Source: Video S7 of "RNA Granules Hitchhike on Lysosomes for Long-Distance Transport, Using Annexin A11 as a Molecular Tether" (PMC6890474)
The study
The authors ask how RNA granules, which have no membrane, are carried over long distances in cells, especially along axons, and what part is played by annexin A11 (ANXA11), a protein mutated in some cases of ALS. They use cell lines, cultured neurons and live zebrafish.

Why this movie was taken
It looks at the proteins in axons of a living animal. Zebrafish embryos were injected with DNA driving fluorescently tagged proteins in neurons (neurod promoter), and axons in the posterior lateral line nerve were filmed by confocal microscopy at 3 days post-fertilization, in tricaine. Magenta: CAPRIN1, an RNA granule protein. Green: ANXA11, apparently wild-type (no mutation is named for this movie). Overlap looks white. Single panel. The methods give 3 frames per second; the printed clock runs from 78 to 149 s. White arrowheads and arrows were added by the authors; their meaning is not explained. The scale bar length and the direction of the cell body are not stated.

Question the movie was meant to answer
How are CAPRIN1 and ANXA11 distributed along the axon, and how does each signal behave over time?

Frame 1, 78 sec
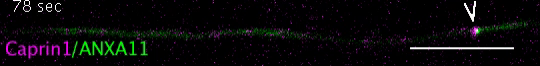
A sensory neuron of the posterior lateral line sends a long, thin axon along the fish's trunk, far from the cell body that makes nearly all its mRNA. To supply protein synthesis out there, neurons pack mRNA with binding proteins such as CAPRIN1 into granules. These condensates have no membrane for a motor adaptor to grip, so one possibility is that they ride on a membrane-bound organelle that kinesin or dynein already pulls along microtubules. Annexins bind acidic membrane lipids in a calcium-dependent way, and ANXA11 also has a long disordered N-terminus that could mix into a granule, which makes it a candidate tether. The movie asks whether the two proteins share a structure in a living axon, and whether they move together.

At the start, the axon carries ANXA11 mostly as a dim, diffuse signal along its length, consistent with a large soluble pool. CAPRIN1 is sparse along the shaft and hard to separate from detector noise, except in one bright punctum at the arrowhead, where ANXA11 overlaps it. That punctum is probably an RNA granule carrying ANXA11; lysosomes are unlabelled, so any carrier is invisible. The dim stretch of axon before it may simply lie out of focus. A single frame cannot show whether the granule is moving or parked.

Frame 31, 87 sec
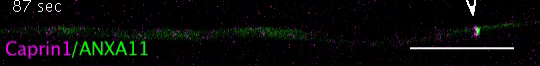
The granule is parked while other CAPRIN1 cargo streams past it. Over these nine seconds it holds its place in the axon, but fainter CAPRIN1 puncta travel both ways along the shaft. One sits just beside it at first, then slips past to its far side by about 83 seconds. Another approaches from the long stretch, covering about three-fifths of the scale bar in four seconds. From about 85 seconds a third comes back past the granule and runs out along the long stretch at about a fifth of a bar per second. The axon's tracks and motors are therefore working, and the stop belongs to this granule: its motors may be disengaged, balanced against each other, or overruled by an anchor to the cytoskeleton.

CAPRIN1 and ANXA11 stay together on it throughout, whereas a passing punctum overlaps it for only a second or two. That argues against two unrelated cargoes crossing by chance, but co-residence at rest does not yet show that they travel together. The passing puncta show no distinct ANXA11 spot.

The two signals on the granule overlap only partly, with CAPRIN1 consistently toward one side. ANXA11 could be concentrated where the granule meets a membrane, but a small misalignment between channels would look the same. Along the shaft, ANXA11 remains diffuse.

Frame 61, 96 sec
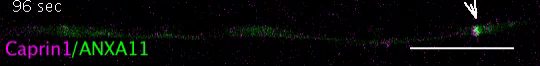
The granule stays parked, now for about 18 seconds, while CAPRIN1 traffic keeps passing in both directions. The punctum that passed it near 85 seconds runs on for two bars until about 94 seconds. From about 91 seconds another follows the same way, passes the granule near 93 seconds and is almost a bar beyond it by 96. A third runs the opposite way far along the shaft. All move at about a fifth of a bar per second, so a local hold on this granule is likelier than a blocked axon. In retinal axons, late endosomes, which can carry RNA, often pause on mitochondria for minutes (PMC6333918); something similar could hold this one, but neither organelle is labelled.

CAPRIN1 and ANXA11 do not separate. CAPRIN1 on the granule dims by about a third from the start, while ANXA11 hardly changes. CAPRIN1 along the shaft dims too, so photobleaching is likelier than selective loss. CAPRIN1 keeps to the same side; a freely tumbling granule should vary this offset, so a fixed arrangement or, more simply, channel misalignment would explain it.

At 96 seconds ANXA11 brightens abruptly along the formerly dim stretch and dims behind the granule, within one frame. Protein cannot redistribute that fast, so the axon has shifted relative to the focal plane; the broader punctum there is not growth. The passing puncta show no distinct ANXA11 spot.

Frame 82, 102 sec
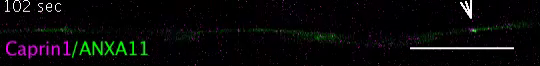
The granule remains parked, now for about 24 seconds, with CAPRIN1 and ANXA11 still together. It makes no net advance along the axon, so whatever restrains it, or keeps its motors idle or balanced, has not released it. Meanwhile the CAPRIN1 punctum that passed it near 93 seconds runs on along the long stretch until about 99.5 seconds, when it fades from view about one and a half bars away. It shows no distinct ANXA11 spot, and after it no other punctum can be followed confidently in this interval. CAPRIN1 on the parked granule also keeps to the same side of ANXA11, so a fixed arrangement and a constant misalignment between channels both remain possible.

The punctum narrows after 96 seconds and looks flattened at 102, but the granule is probably not shrinking. Parts of the axon at the same height in the image widen or thin together with it, which suggests tissue movement during the line-by-line scan, on top of changes in focus. Tricaine suppresses muscle activity but usually leaves the heart beating, so heartbeat is one possible source.

The shifting ANXA11-rich swellings along the shaft are therefore not moving cargo; ANXA11 there remains diffuse.

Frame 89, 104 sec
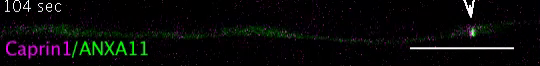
The granule is still parked about 26 seconds into the movie, with CAPRIN1 and ANXA11 together and no net advance along the axon. Whatever holds it, or keeps its motors idle or balanced, has not let go in these two seconds.

The granule looks stretched across the axon at 104 seconds, having looked flattened at 102, but it has probably not changed shape. Axon segments at the same height in the image widen with it, while the lower-lying segment stays thin, which supports tissue movement during the scan. CAPRIN1 keeps to the same side of ANXA11 along the axon whether the granule looks flat or stretched, so this movement is unlikely to create their offset; a fixed arrangement or constant channel misalignment still could.

ANXA11 remains diffuse along the shaft, and no second CAPRIN1 granule can be followed.

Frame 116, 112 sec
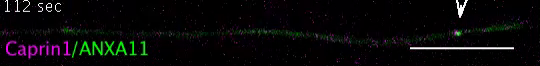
The granule has left its parking place. It held still until 111 seconds, about 33 seconds in all, then moved roughly one-seventh of the scale bar within about a second, toward the longer visible stretch of axon. The ANXA11-rich patch far along the shaft stays put, so the granule moved within the axon rather than being carried by the tissue. So abrupt and directed a step suggests that motors engaged, or won against an anchor or opposing motors, though one step cannot yet establish a sustained run. Kinesin or dynein cannot be assigned without knowing where the cell body lies.

CAPRIN1 and ANXA11 make the step together, the first sign here that they travel as one unit, as expected if ANXA11 tethers the granule to a carrier. CAPRIN1 stays on the now leading side, as it was at rest, so their offset did not arise from motion. The granule's brief dim, broken look at 107 seconds is probably tissue movement, since its compact signal returns at 108.

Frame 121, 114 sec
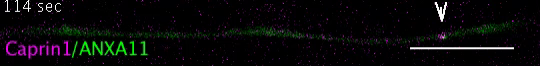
The granule has turned its first step into a run. It advances in every frame from 112 to 114 seconds, in the same direction and without a pause or reversal, covering roughly another one-seventh of the scale bar. The ANXA11-rich patches farther along the shaft hold their positions, so this is transport within the axon. Such steady progress is hard to explain by diffusion, and suggests that one motor type now dominates, moving the granule along a microtubule. If the bar were 10 µm, the speed would be a little under 1 µm per second, within the usual range for motor-driven organelles.

CAPRIN1 and ANXA11 travel together, with CAPRIN1 leading, which strengthens the case that they ride as one unit; it does not show that ANXA11 is the tether. At 114 seconds ANXA11 looks weaker on the granule, but CAPRIN1-channel noise also rises across the field, so one frame does not establish loss or separation. Along the shaft, ANXA11 stays diffuse.

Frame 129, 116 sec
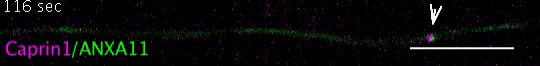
The granule slows almost to a stop and then runs on. From 114 to late in 115 seconds it creeps forward by only about 3% of the scale bar, hardly more than the jitter of the tissue. It then covers roughly another tenth of the bar in about a second, in the same direction and at about its earlier speed. A short pause without reversal suggests that its motors briefly detached or met an obstacle, such as a crossing microtubule or another organelle, and that the same motor type then regained control. The ANXA11-rich patch far along the shaft does not follow.

CAPRIN1 and ANXA11 stay together through slowing and restart, so their association now holds across changes of speed, though this still does not show that ANXA11 is the tether. ANXA11 is clear again on the granule just after 114 seconds, so its weakness there was not loss. The broader CAPRIN1 signal at the end coincides with widening of the neighbouring axon, so the granule has probably not grown.

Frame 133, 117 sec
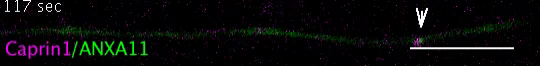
The granule keeps running in the same direction for about a second, at close to its earlier speed, covering roughly one-ninth of the scale bar. It then barely moves between the last two frames. That hesitation is no larger than the tissue jitter, so it may be another brief pause like the one near 115 seconds, or just noise. The granule's path also follows the axon's gentle bend, and the ANXA11-rich patch far along the shaft does not travel with it. Both fit a motor still pulling it along a microtubule inside the axon.

CAPRIN1 and ANXA11 advance by nearly equal distances, with CAPRIN1 leading and the gap between them roughly constant. Neither is left behind, as expected if they share one carrier, though the carrier remains unseen. CAPRIN1 dims briefly partway through, as the axon broadens and fades, then recovers, so the granule has probably not shed protein. Elsewhere ANXA11 stays diffuse.

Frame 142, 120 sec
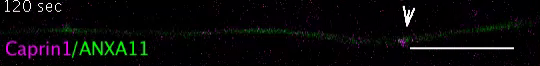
The granule loses speed without changing direction. From 117 to early in 119 seconds it creeps forward by only about 4% of the scale bar, barely more than the tissue jitter. The hesitation at the end of the last note was therefore probably a real slowdown rather than noise. It then advances by roughly another one-eleventh of the bar by 120 seconds, at perhaps half its earlier running speed, while the ANXA11-rich patch far along the shaft stays put. With no reversal, the same motor type probably still dominates, but with fewer engaged motors, an opposing motor or a crowded stretch of axon adding drag; the movie cannot choose among these.

CAPRIN1 and ANXA11 slow down and move on together, with CAPRIN1 still leading and their gap roughly unchanged. ANXA11 is hard to see on the granule early in 120 seconds, when the granule looks flattened, but it soon returns in place, so the proteins have probably not separated. Along the shaft, ANXA11 remains diffuse.

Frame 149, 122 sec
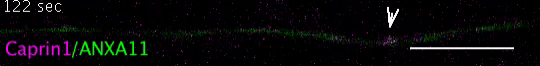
The granule regains speed, so the slowdown in the last note was a temporary lapse and the motor drive was not failing. It barely moves during 120 seconds, then covers roughly one-eighth of the scale bar in just under two seconds, at perhaps three-quarters or more of its earlier running speed. The ANXA11-rich patch far along the shaft stays put. In all, the granule has travelled just over four-fifths of the bar in some 11 seconds, with several hesitations but no clear reversal. Repeated stalls and same-direction restarts suggest that one motor type keeps control, re-engaging after brief detachment or an obstacle.

CAPRIN1 still leads and ANXA11 trails by a roughly constant gap. ANXA11 on the granule has dropped to under half its level at rest and is now only slightly brighter than the diffuse shaft signal, while CAPRIN1 dims less. The drop comes as the granule enters the lowest stretch of the axon, where focus was already doubtful, so defocus is a likelier cause than ANXA11 leaving, though partial loss cannot be excluded. In the last frame the punctum looks broad and its centre is uncertain, so whether it has paused again cannot be judged, and its dispersal should not be inferred.

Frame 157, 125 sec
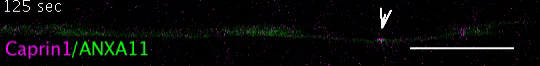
The granule slows again but keeps its direction. It creeps forward by only about one-twelfth of the scale bar in roughly three seconds, about a third of its running speed, and the last few frames are within tissue jitter. The compact punctum at 123 seconds shows that it had not dispersed. Recurring slow phases without a clear reversal suggest intermittent motor engagement or drag from local obstacles, rather than a sustained switch to the opposing motor.

CAPRIN1 still leads, with ANXA11 beside or just behind it where its signal is clear, so they creep together as they ran together.

A second CAPRIN1 cluster may be following from the stretch of axon behind. From 124 seconds it becomes clearer and appears progressively closer, ending about three-quarters of the bar behind. ANXA11 surrounds it, but the axon widens there and at similar heights elsewhere, as expected from tissue movement, so the ANXA11 swelling is not evidence of recruitment. Whether this is a second travelling granule needs a longer track.

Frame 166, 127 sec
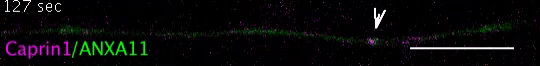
A second CAPRIN1 granule is now running along the axon, which resolves the doubt in the last note. It closes in steadily from behind in the same direction, covering about half the scale bar in under three seconds, roughly twice the first granule's running speed. The gap shrinks from about three-quarters of the bar to just over a third. The ANXA11-rich patch far ahead stays put, so this is transport. Axonal microtubules are mostly oriented one way, so both granules are probably pulled by the same class of motor. Their different speeds point to granule-specific motor engagement or local drag rather than an axon-wide slowdown.

The first granule barely moves until late in 126 seconds, then advances by nearly one-tenth of the bar, with ANXA11 still overlapping or just behind CAPRIN1. ANXA11 on the second is hard to separate from the diffuse shaft signal, and the ANXA11 swelling around it at 125 seconds does not travel along, so co-transport there remains unproven.

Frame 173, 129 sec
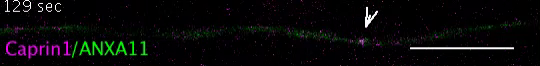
The first granule keeps moving in the same direction, but slowly. It covers about one-tenth of the scale bar in just over two seconds, less than half its running speed, most of it between 128 and 129 seconds, and then barely moves. The ANXA11-rich patch far ahead stays put. The same motor type probably still dominates, with intermittent engagement or local drag.

ANXA11 trails CAPRIN1 at 128 seconds, but early in 129 seconds it overlaps CAPRIN1 almost all round. ANXA11 is so faint and grainy here that rearrangement cannot be told from noise. The two proteins do not separate.

The following CAPRIN1 cluster keeps closing in, more slowly and more faintly than before, from about two-fifths to about one-third of the bar behind. A fainter leading group of specks seems to split from it near 127 seconds and to run on faster toward the granule, so the cluster may hold more than one cargo. Neither shows a distinct ANXA11 spot. The first granule's brief brightening at 129 seconds fades again, so it is not evidence that any of them merged with it.

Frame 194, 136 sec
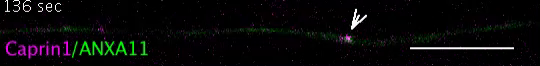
The first granule parks for about five seconds, then runs again in the same direction. It stays within tissue jitter from 129 to 134 seconds, then covers roughly one-eighth of the scale bar by 136 seconds, fastest at the end. ANXA11, still faint, stays close to CAPRIN1 through the stop and restart, so they still behave as one unit.

Traffic passes the parked granule as it did at its first stop. The following cluster comes within a fifth of a bar and is lost from view near 131 seconds. Ahead of the granule, a CAPRIN1 punctum runs on in the same direction from about 129.5 to 133 seconds, covering roughly three-quarters of a bar. It could be the follower's faster leading group, having passed, but its crossing was not seen.

Another CAPRIN1 punctum travels the opposite way, from the far end of the axon toward this granule. It lingers until about 132 seconds, then covers nearly three-quarters of the bar by 136, about twice as fast as the granule usually runs. It passes the stationary ANXA11-rich patch, so tissue drift cannot explain it. With axonal microtubules usually aligned one way, opposite traffic suggests that kinesin drives one cargo and dynein the other; which is which remains unknown, and a second, bundled axon cannot be excluded. None of these puncta has a clear ANXA11 spot above the shaft signal.

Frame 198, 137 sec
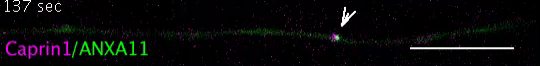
The granule turns its restart into another run. It advances in every frame in the same direction, covering roughly one-eighth of the scale bar in just over a second, at or slightly above its running speed before the five-second stop. The ANXA11-rich patches ahead stay put, so this is transport within the axon. The same motor type has probably re-engaged, so the long stop was not a switch of direction.

ANXA11 is clearer on the granule than at 136 seconds, forming a compact spot that overlaps CAPRIN1 and trails it as both advance. This is good evidence that they travel together. CAPRIN1 brightened as well when the granule left the lowest, dim stretch of the axon, so better focus explains the brightening more simply than recruitment.

The CAPRIN1 punctum travelling the opposite way fades just after 136 seconds, in a stretch of shaft where ANXA11 is dim too, so it may have left focus rather than stopped. Specks nearer the granule lie too far ahead to be its next step. Its fading does not undo the steady track it made before, so the axon still appears to carry CAPRIN1 both ways.

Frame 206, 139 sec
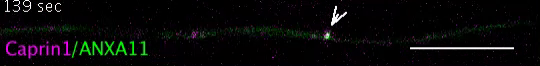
The granule drops out of its run into a slow crawl, still in the same direction. It covers only about one-twelfth of the scale bar in a little over two seconds, roughly a third of its running speed, in small, uneven steps, while the ANXA11-rich patch far ahead stays put. The same motor type probably still dominates, with intermittent engagement or local drag. CAPRIN1 and ANXA11 creep along together. ANXA11 trails for most of the interval, then overlaps CAPRIN1 more fully at 139 seconds, as it did briefly at 129. One grainy frame cannot tell rearrangement within the granule from noise or tissue movement.

A CAPRIN1 cluster emerges from the shaft ahead in the last second and steps toward the granule at more than twice the granule's running speed, ending about one and a quarter bars away. It lies where the oncoming punctum lost just after 136 seconds would be had it kept its pace, so it is probably the same cargo after a stretch out of focus. The axon thus carries CAPRIN1 both ways, unless a second, bundled axon lies alongside. The cluster has no clear ANXA11 spot above the diffuse shaft signal.

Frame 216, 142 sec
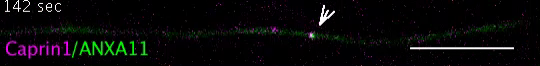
The axon is carrying CAPRIN1 cargo in both directions at once. The oncoming cluster advances steadily toward the granule, covering about three-quarters of the scale bar in some three seconds and closing the gap from one and a quarter bars to about a third. The stationary ANXA11-rich patch rules out drift. At nearly three times the granule's running speed and without a clear pause, this looks like motor-driven transport. With axonal microtubules usually aligned one way, kinesin probably drives one cargo and dynein the other, unless a second, bundled axon is involved.

The first granule picks up from its crawl, covering about one-seventh of the bar at roughly half its running speed. ANXA11 trails CAPRIN1 in most frames and keeps pace with it. The oncoming cluster shows no distinct ANXA11 spot. Averaged along its track, its ANXA11 relative to CAPRIN1 is less than about a quarter of the granule's, so a load in the same proportion should have been visible; it may carry little or none. Visible ANXA11 enrichment therefore does not mark every moving CAPRIN1 punctum.

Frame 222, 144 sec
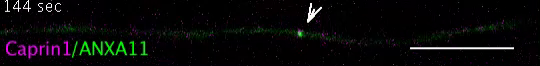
The two cargoes pass each other and keep going. The oncoming CAPRIN1 cluster reaches the granule at 143 seconds, overlaps it early in 144 seconds, and reappears behind it as a fainter group of specks about one-fifth of the scale bar away. Its steps are similar before and after, so it probably passed intact and the granule did not shed it. They may use different microtubules in one axon, or lie in separate bundled axons. The granule neither stalls nor reverses: it covers about one-ninth of the bar in some two seconds, roughly half to two-thirds of its running speed, slowing at the end.

The encounter shows what a chance crossing looks like: overlap lasting only a frame or two. CAPRIN1 and ANXA11 on the granule have instead stayed together for over a minute, through stops and runs, which strengthens the case for a physical association. ANXA11 stays with the granule, still trailing, and the cluster emerges without a distinct ANXA11 spot. Exchange of a little CAPRIN1 cannot be excluded.

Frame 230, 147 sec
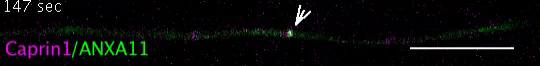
The granule parks for a little over a second after the encounter, then runs again in the same direction. It stays within tissue jitter until late in 145 seconds, then covers roughly one-tenth of the scale bar by 147 seconds, near its usual running speed. The same motor type has probably re-engaged. ANXA11 remains on the granule throughout, at first trailing CAPRIN1 and then overlapping it more fully, so they still behave as one unit.

The CAPRIN1 cluster that passed it keeps receding in the opposite direction, covering over three-fifths of the bar at about its speed before the crossing. This supports an intact passage, with no sign that the granule held it back.

Another CAPRIN1 cluster approaches the granule at roughly half that speed, ending nearly a bar ahead, while the ANXA11-rich patch beyond it stays put. It adds to the traffic against the granule's direction, which has recurred since the first seconds. Their different speeds again suggest that motor engagement or drag is set cargo by cargo. Neither cluster shows a distinct ANXA11 spot above the shaft signal.

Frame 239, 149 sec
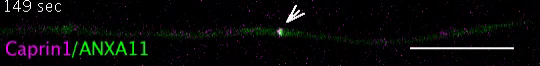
The granule ends the movie in another slow phase. It advances by about 7% of the scale bar in a little over a second, then only 2–3% more by 149 seconds, barely beyond tissue jitter. The same motor type probably still prevails, with intermittent engagement or local drag. By adding up the steps, the granule has travelled nearly two bars in some 38 seconds, with no clear reversal.

CAPRIN1 is again mostly on the leading side as the granule slows, with ANXA11 just behind. Their shared travel through every stop and restart supports one physical unit, but cannot show that ANXA11 is the tether or that a lysosome is the carrier.

The CAPRIN1 cluster that passed it recedes by another half bar, slowing near the end. The next cluster probably continues toward the granule, covering about one-third of a bar, though it is indistinct at times. Both move against the stationary ANXA11-rich patches, which favours recurrent opposite traffic. Neither shows a distinct ANXA11 spot, so most visible ANXA11 remains diffuse along the axon.

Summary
RNA granules have no membrane, so long-distance axonal transport may depend on attachment to a motor-driven organelle, with ANXA11 as a candidate tether. In this lateral line axon, one CAPRIN1 granule carrying ANXA11 stayed parked from 78 to 111 seconds, then moved abruptly. It ran from 112 to 117 seconds with a brief stall near 115, alternated slow phases and runs until 129, parked until 134, and ran again to 137. It then crawled, paused and restarted until 149. Over about 38 seconds it covered nearly two scale bars without a clear reversal, while ANXA11-rich patches on the shaft stayed put. This fits one motor type prevailing, with intermittent engagement or local obstacles.

Other CAPRIN1 puncta were fainter but moved in both directions from the start. At 78–99 seconds several travelled at about a fifth of a bar per second, some straight past the parked granule. Few or none could be followed from about 100 to 123 seconds; a focus shift at 96 seconds may have hidden some. A cluster then followed the granule at 124–131 seconds, and another punctum ran on ahead of it. One oncoming punctum set off near 132 seconds, faded just after 136, probably reappeared at 138, passed the granule at 143–144 and kept going. Another approached from 144.

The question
Partly answered. ANXA11 is mostly diffuse along the axon, with a few stationary patches and clear enrichment on one granule. CAPRIN1 is sparse on the shaft and concentrated in puncta, many of them moving. On the main granule the proteins stay together at rest (78–111 seconds), while running (112–117, 134–137) and to the end at 149. ANXA11 there is barely above the shaft signal from about 122 to 134, probably through defocus. Several crossings show how brief a chance overlap is. This is good evidence of co-transport, but from one granule: the other moving puncta show no distinct ANXA11 spot. The movie does not show that ANXA11 is the tether or that a lysosome is the carrier. In a companion movie of zebrafish axons, CAPRIN1 granules do travel with LAMP1-marked lysosomes in both directions, so that carrier is plausible.

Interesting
1. CAPRIN1 puncta without visible ANXA11 enrichment move, and the best-tracked one travelled nearly three times faster than the granule's usual run. Relative to CAPRIN1, their ANXA11 is less than about a quarter of the granule's. They may use another tether, need very little ANXA11, or lie in a bundled axon that expresses less. Movement: confident. Low ANXA11: fairly confident. Complete lack: unsure. Test: track many granules with brighter tags and a lysosome marker, with and without ANXA11.

2. The granule stopped for 33 seconds while other CAPRIN1 cargo passed it both ways, then stopped for about five and resumed the same way. The hold is therefore probably local to this granule or its track: it may dock, or its motors may disengage. The stops and the passing traffic are clear; the cause is a guess. Test: image microtubules, mitochondria and calcium alongside granules, and use known axon orientation to assign kinesin or dynein.

3. While the granule was parked, its CAPRIN1 dimmed by about a third by 96 seconds, but its ANXA11 hardly changed. Shaft CAPRIN1 dimmed too, so bleaching with little replacement is likelier than selective loss; low confidence. Test: vary the laser dose, swap fluorophores, and measure exchange by photobleaching recovery on parked granules.

CAPRIN1's steady offset from ANXA11 is probably channel misalignment: the stationary shaft patches show a similar shift the same way, and the granule's offset roughly halves farther along the axon.

